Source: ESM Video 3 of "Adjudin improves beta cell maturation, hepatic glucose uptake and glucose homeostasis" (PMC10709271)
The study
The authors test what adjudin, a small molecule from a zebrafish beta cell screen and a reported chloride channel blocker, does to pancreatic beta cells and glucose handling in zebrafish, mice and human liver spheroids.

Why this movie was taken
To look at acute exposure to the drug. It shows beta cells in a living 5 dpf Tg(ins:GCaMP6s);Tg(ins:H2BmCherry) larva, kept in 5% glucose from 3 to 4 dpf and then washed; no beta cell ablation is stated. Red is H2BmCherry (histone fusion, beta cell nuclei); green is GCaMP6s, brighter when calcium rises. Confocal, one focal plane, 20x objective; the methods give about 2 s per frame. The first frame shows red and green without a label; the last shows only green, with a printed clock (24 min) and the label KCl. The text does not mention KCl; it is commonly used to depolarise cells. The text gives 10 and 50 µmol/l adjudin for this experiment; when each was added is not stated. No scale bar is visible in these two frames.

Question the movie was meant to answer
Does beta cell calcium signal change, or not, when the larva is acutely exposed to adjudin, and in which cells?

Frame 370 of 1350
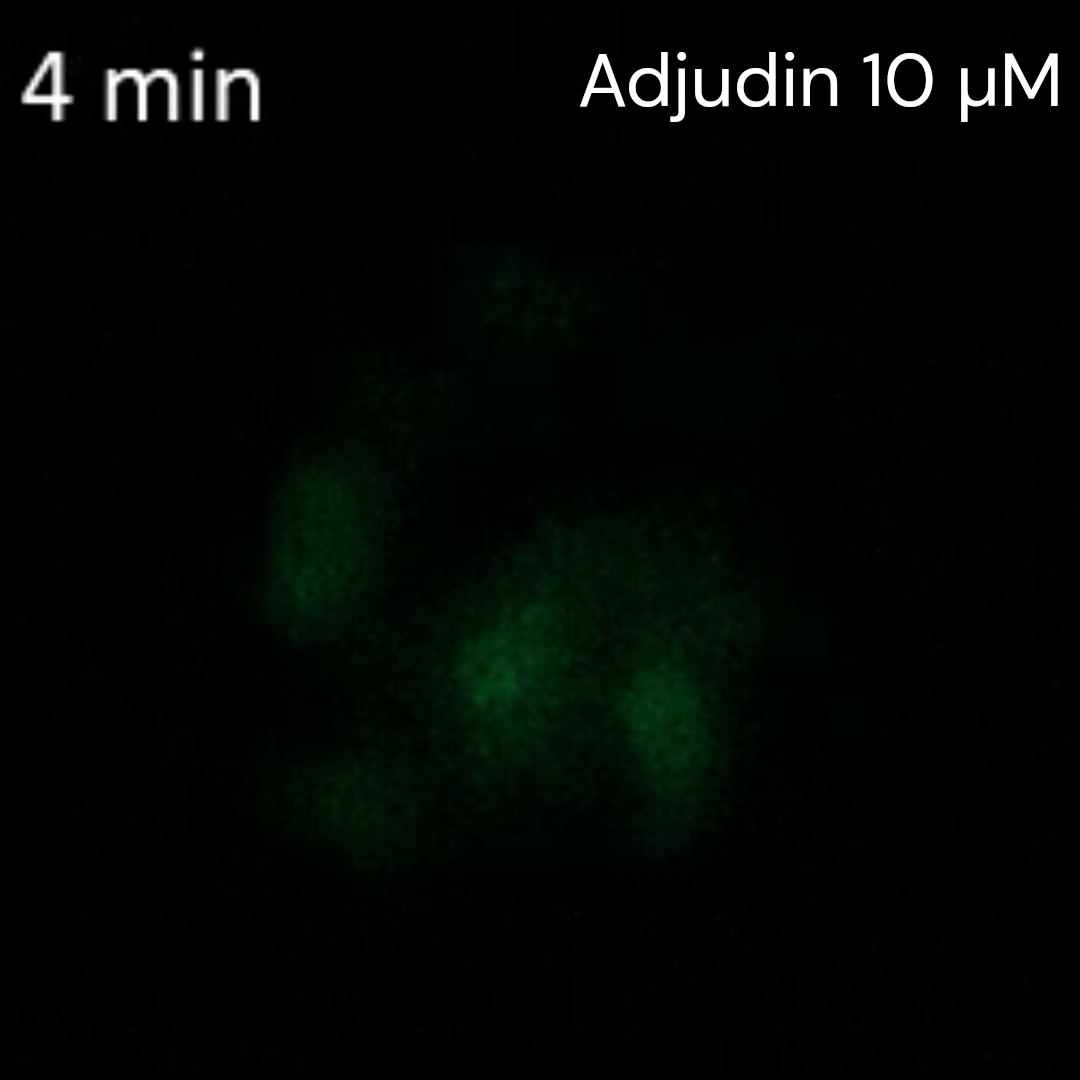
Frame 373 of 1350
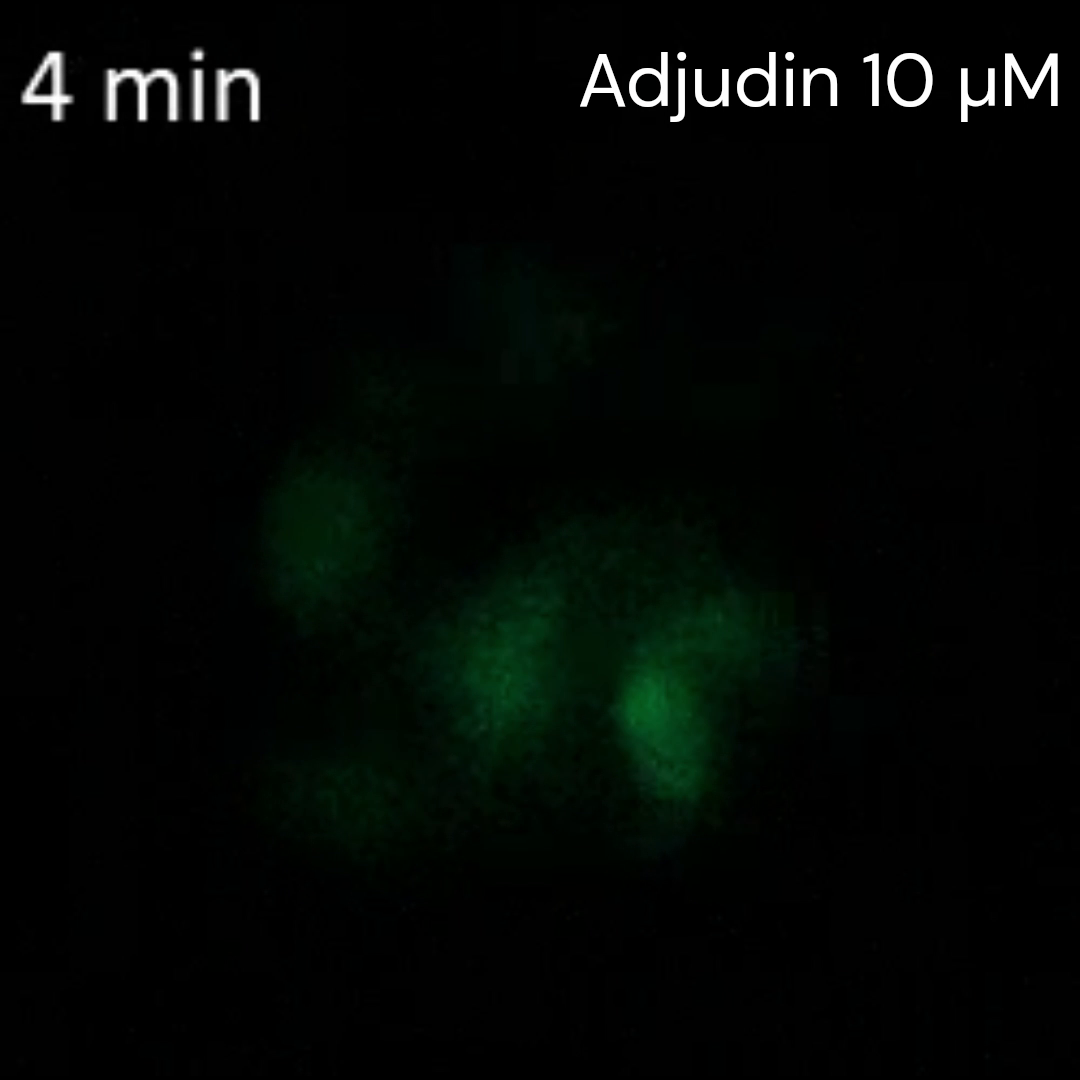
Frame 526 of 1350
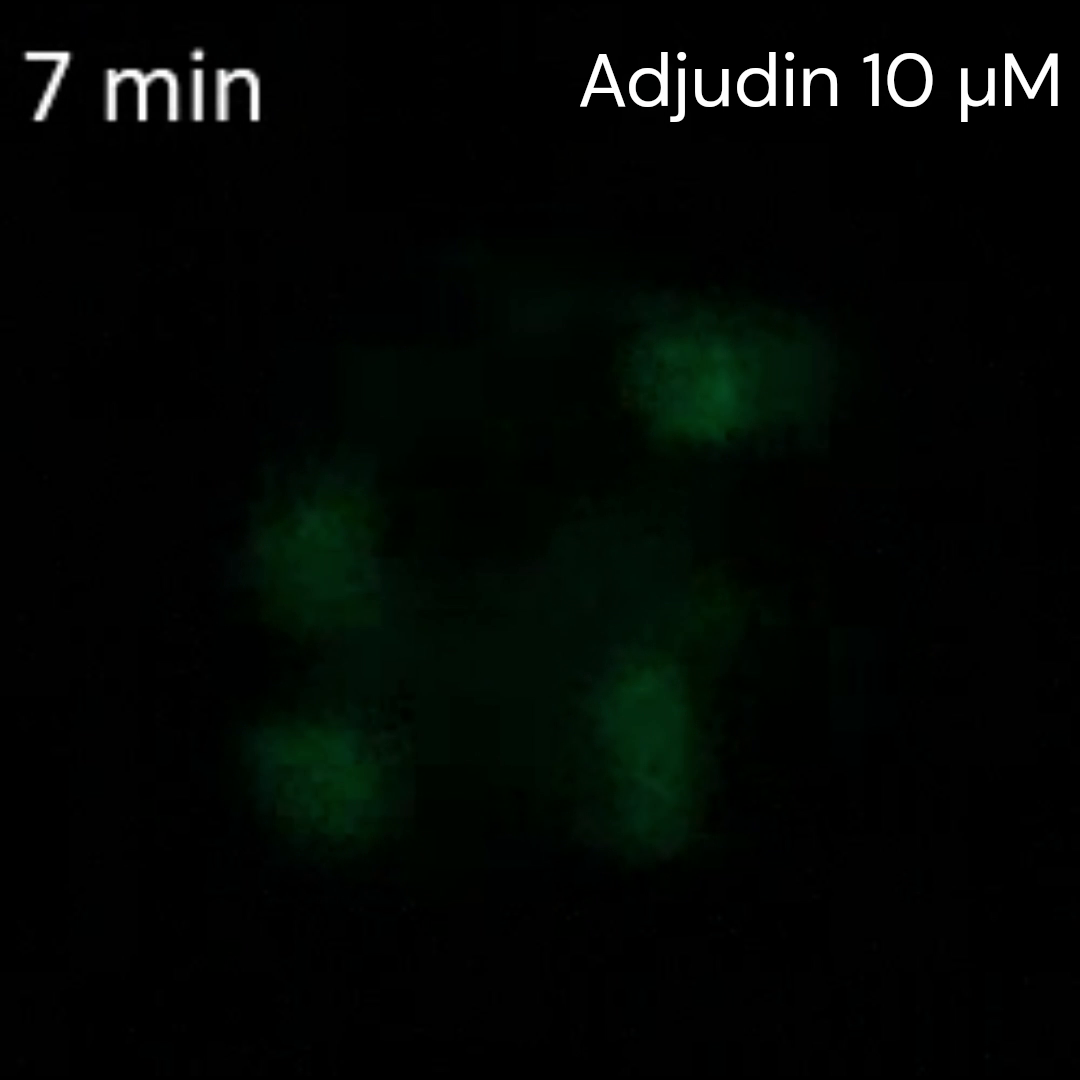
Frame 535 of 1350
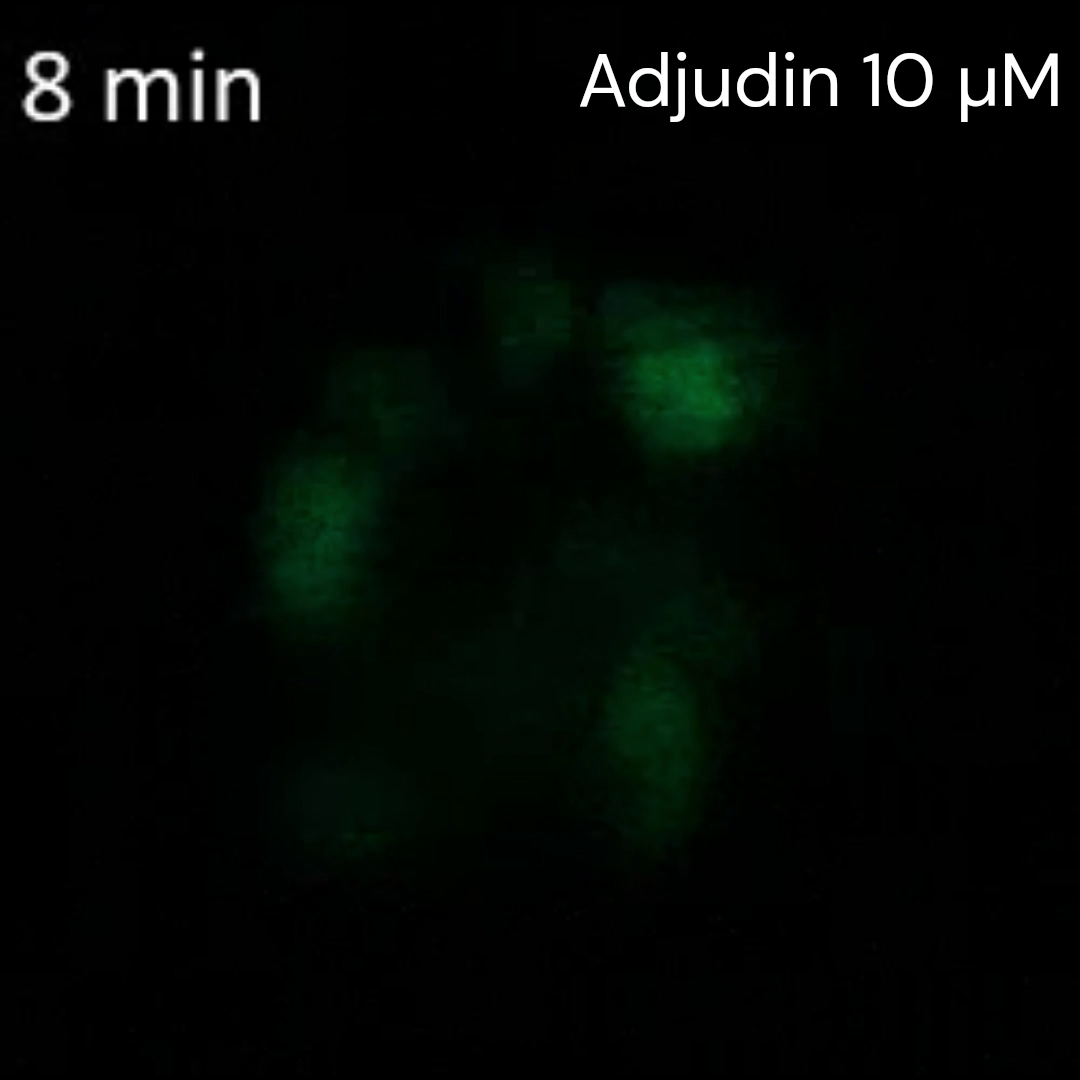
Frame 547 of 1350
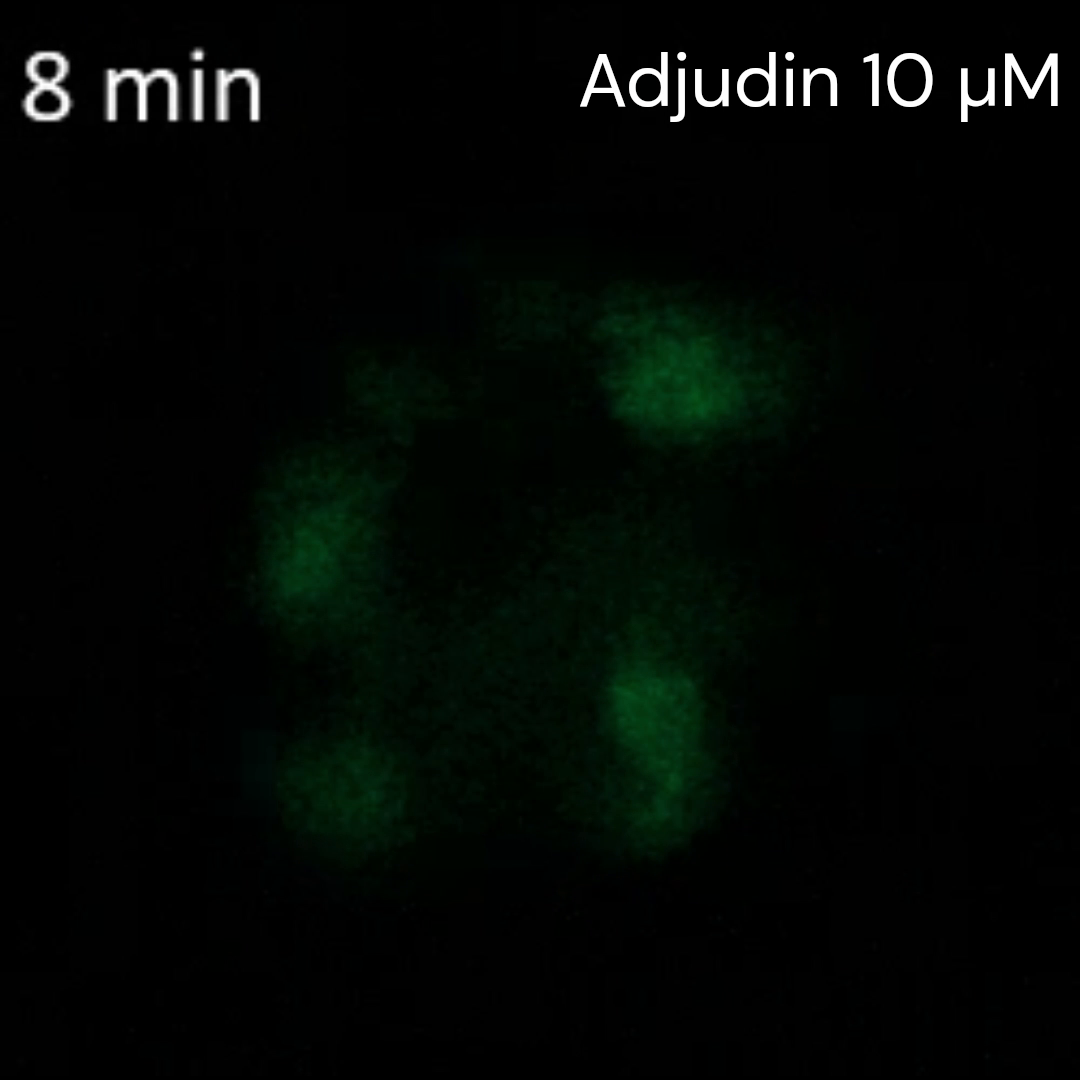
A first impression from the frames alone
The first calcium rise under 10 µmol/l adjudin travels in order around the islet rim, from neighbour to neighbour over about two minutes. Seen: the pair peaks by frame 385 as the intermediate edge cell begins to rise. The next rim cell and the far-end cell are bright at 423. The far-end cell outlasts its neighbour at 461, and the cell across the far end flares only at 500. After the jump from the pair, the order follows position along the rim, which the notes call only staggered or in turn. Known: gap-junction calcium waves in islets usually cross neighbours in seconds or less. Inference: steps of tens of seconds suggest a slow spreading signal (drug arrival front, paracrine factor, metabolic delay) or graded thresholds along the rim, rather than electrical coupling. A slow tilt of the focal plane along the rim is the main rival, but the far-end cells rise far above their baseline focal swings.

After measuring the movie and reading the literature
Islet cells switch on one after another
After a drug was added, six insulin-producing cells in one fish larva lit up at different times over about two minutes, but the tests made here do not show a signal travelling from neighbour to neighbour.

The first reader saw the first calcium rise under 10 µmol/l adjudin pass round the islet edge, cell to cell, in about two minutes. The test that "travels" needs came out against it: if the path may start anywhere and run either way, an order this good arises by chance one time in six. With five units that test is weak. A vehicle run, a second larva and a coupling block are missing.

What is seen is staggered activation of 6 of 8 measured cells in one larva. Each image lasts about 7 s by the clock. The elongated cell and its partner reach half height at frame 379, the intermediate edge cell and its neighbour at 397, the far-end cell at 403, the cell across the far end at 496. The rises are severalfold, unsaturated and robust to ROI choice.

The middle three cells come within one or two images of each other, then about 100 s pass. The lower-left cell, on the rim between the first pair and the next responder, shows no clear rise. The last cell is the rim cell nearest the partner. At 50 µmol/l the four rim cells rise within three images, in no such order. In favour of order, a path chosen after the fact gives p=0.033, and over seven cells the ranks at the two doses agree partly (rho 0.72, p=0.067), because the pair leads both times.

The focal plane flips, once inside the window. Restricting to images with the focus proxy low leaves the order intact except for ties, and the last cell's rise occurs while the focus-sensitive cells are steady. Red is not shown after the opening, so focus is not fully settled.

I favour individual latencies to a slowly building stimulus (about 55%, inference). Larval zebrafish beta cells respond asynchronously to indirect glucose, and adult neighbours are uncoupled. Against this, neighbouring rim cells correlate even before the drug (0.55 after focus regression). Mouse islets show organised first responses over 14 to 292 s, so a real wave would be a known kind of event under a new stimulus.

The source partly contains this. Three of six rows of ESM Fig. 1 match my traces at one time offset (r 0.94 to 0.96, colours read by eye), so it plots the stagger of three of these cells, without position. That alignment also suggests that the figure's addition lines fall about 73 s after the movie's 10 µmol/l label and about 104 s before its 50 µmol/l label. Any argument from drug arrival must first settle this. Cause remains untested.

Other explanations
1. Slow spread between neighbours (paracrine or weak coupling), about 15%. For: rank order on a chosen path, p 0.033; correlated neighbours. Against: p 0.167 with free start, p 1.0 counting the silent rim cell; last cell nearest the first pair; no rim order at 50 µM.

2. Graded thresholds along the rim, about 8%. For: the pair leads at both doses. Against: the four rim cells reorder at 50 µM.

3. Drug arrival front, about 5%. Against: distance from the first pair does not predict onset. Addition time is uncertain: movie label frame 301, figure line about 361-370.

4. Focal movement as main cause of the order, about 10%. The plane flips (lower-left against next-rim r -0.9 at baseline; flips at 391, 526, 529, 541). In low-proxy images the order stays intermediate, then next-rim or tie, far-end, last. The last cell rises 6 to 64 at 481-496 while lower-left and intermediate stay 16-19 and 46-48. Red is not displayed after the opening, so not settled.

5. Spontaneous activity, about 7%. For: the centre cell peaks as high before any label (75) as at 10 µM (74); the pair starts at about 53 and 47. Against: the other four 10 µM responders reach 2.5 to 9 times their pre-label maxima. No vehicle.

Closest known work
Nearest: PMC9506623 (passages opened). Mouse islets under glucose: first-phase onset is organised around first-responder cells; first to last cell takes 14-292 s; spread 0.16-3.3 µm/s. Same: slow staggered onset of similar length. Differs: isolated mouse islets, glucose, distance relation tested over many cells.

PMC6300091 (passages opened): larval zebrafish beta cells, GCaMP6s, slow asynchronous responses to indirect glucose, synchronous to intravenous. Same species and age; no rim order, no adjudin.

PMC6546968 (passages opened): adult zebrafish beta cells poorly coupled.
PMC6624746 (passages opened): progressive recruitment with varied delays in beta cells.
PMC9007585 (passages opened; abstract): larval zebrafish coupling falls with distance.

Left as new: only the stimulus (acute adjudin) and the position of six cells in one larva. Three searches found no other paper on acute adjudin and beta cell calcium.

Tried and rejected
Saturation in the 10 µM window: no, sampled green maximum about 206. ROI size or statistic making the order: no. Straight-line spread from the first pair: not supported. Rim walk with any start: p 0.167, and with only 5 units this test could hardly go below it, so it is a weak test. Same rim order at 50 µM: no; same overall rank: rho 0.72, p 0.067. Focal flips making the last rise: rejected; making the sub-20 s steps: not favoured but not excluded. The rises near the KCl label are at 1123 in all four rim cells, too simultaneous to separate from a focus shift. KCl count in ESM Video 1 not used; the script failed for ESM Video 2.

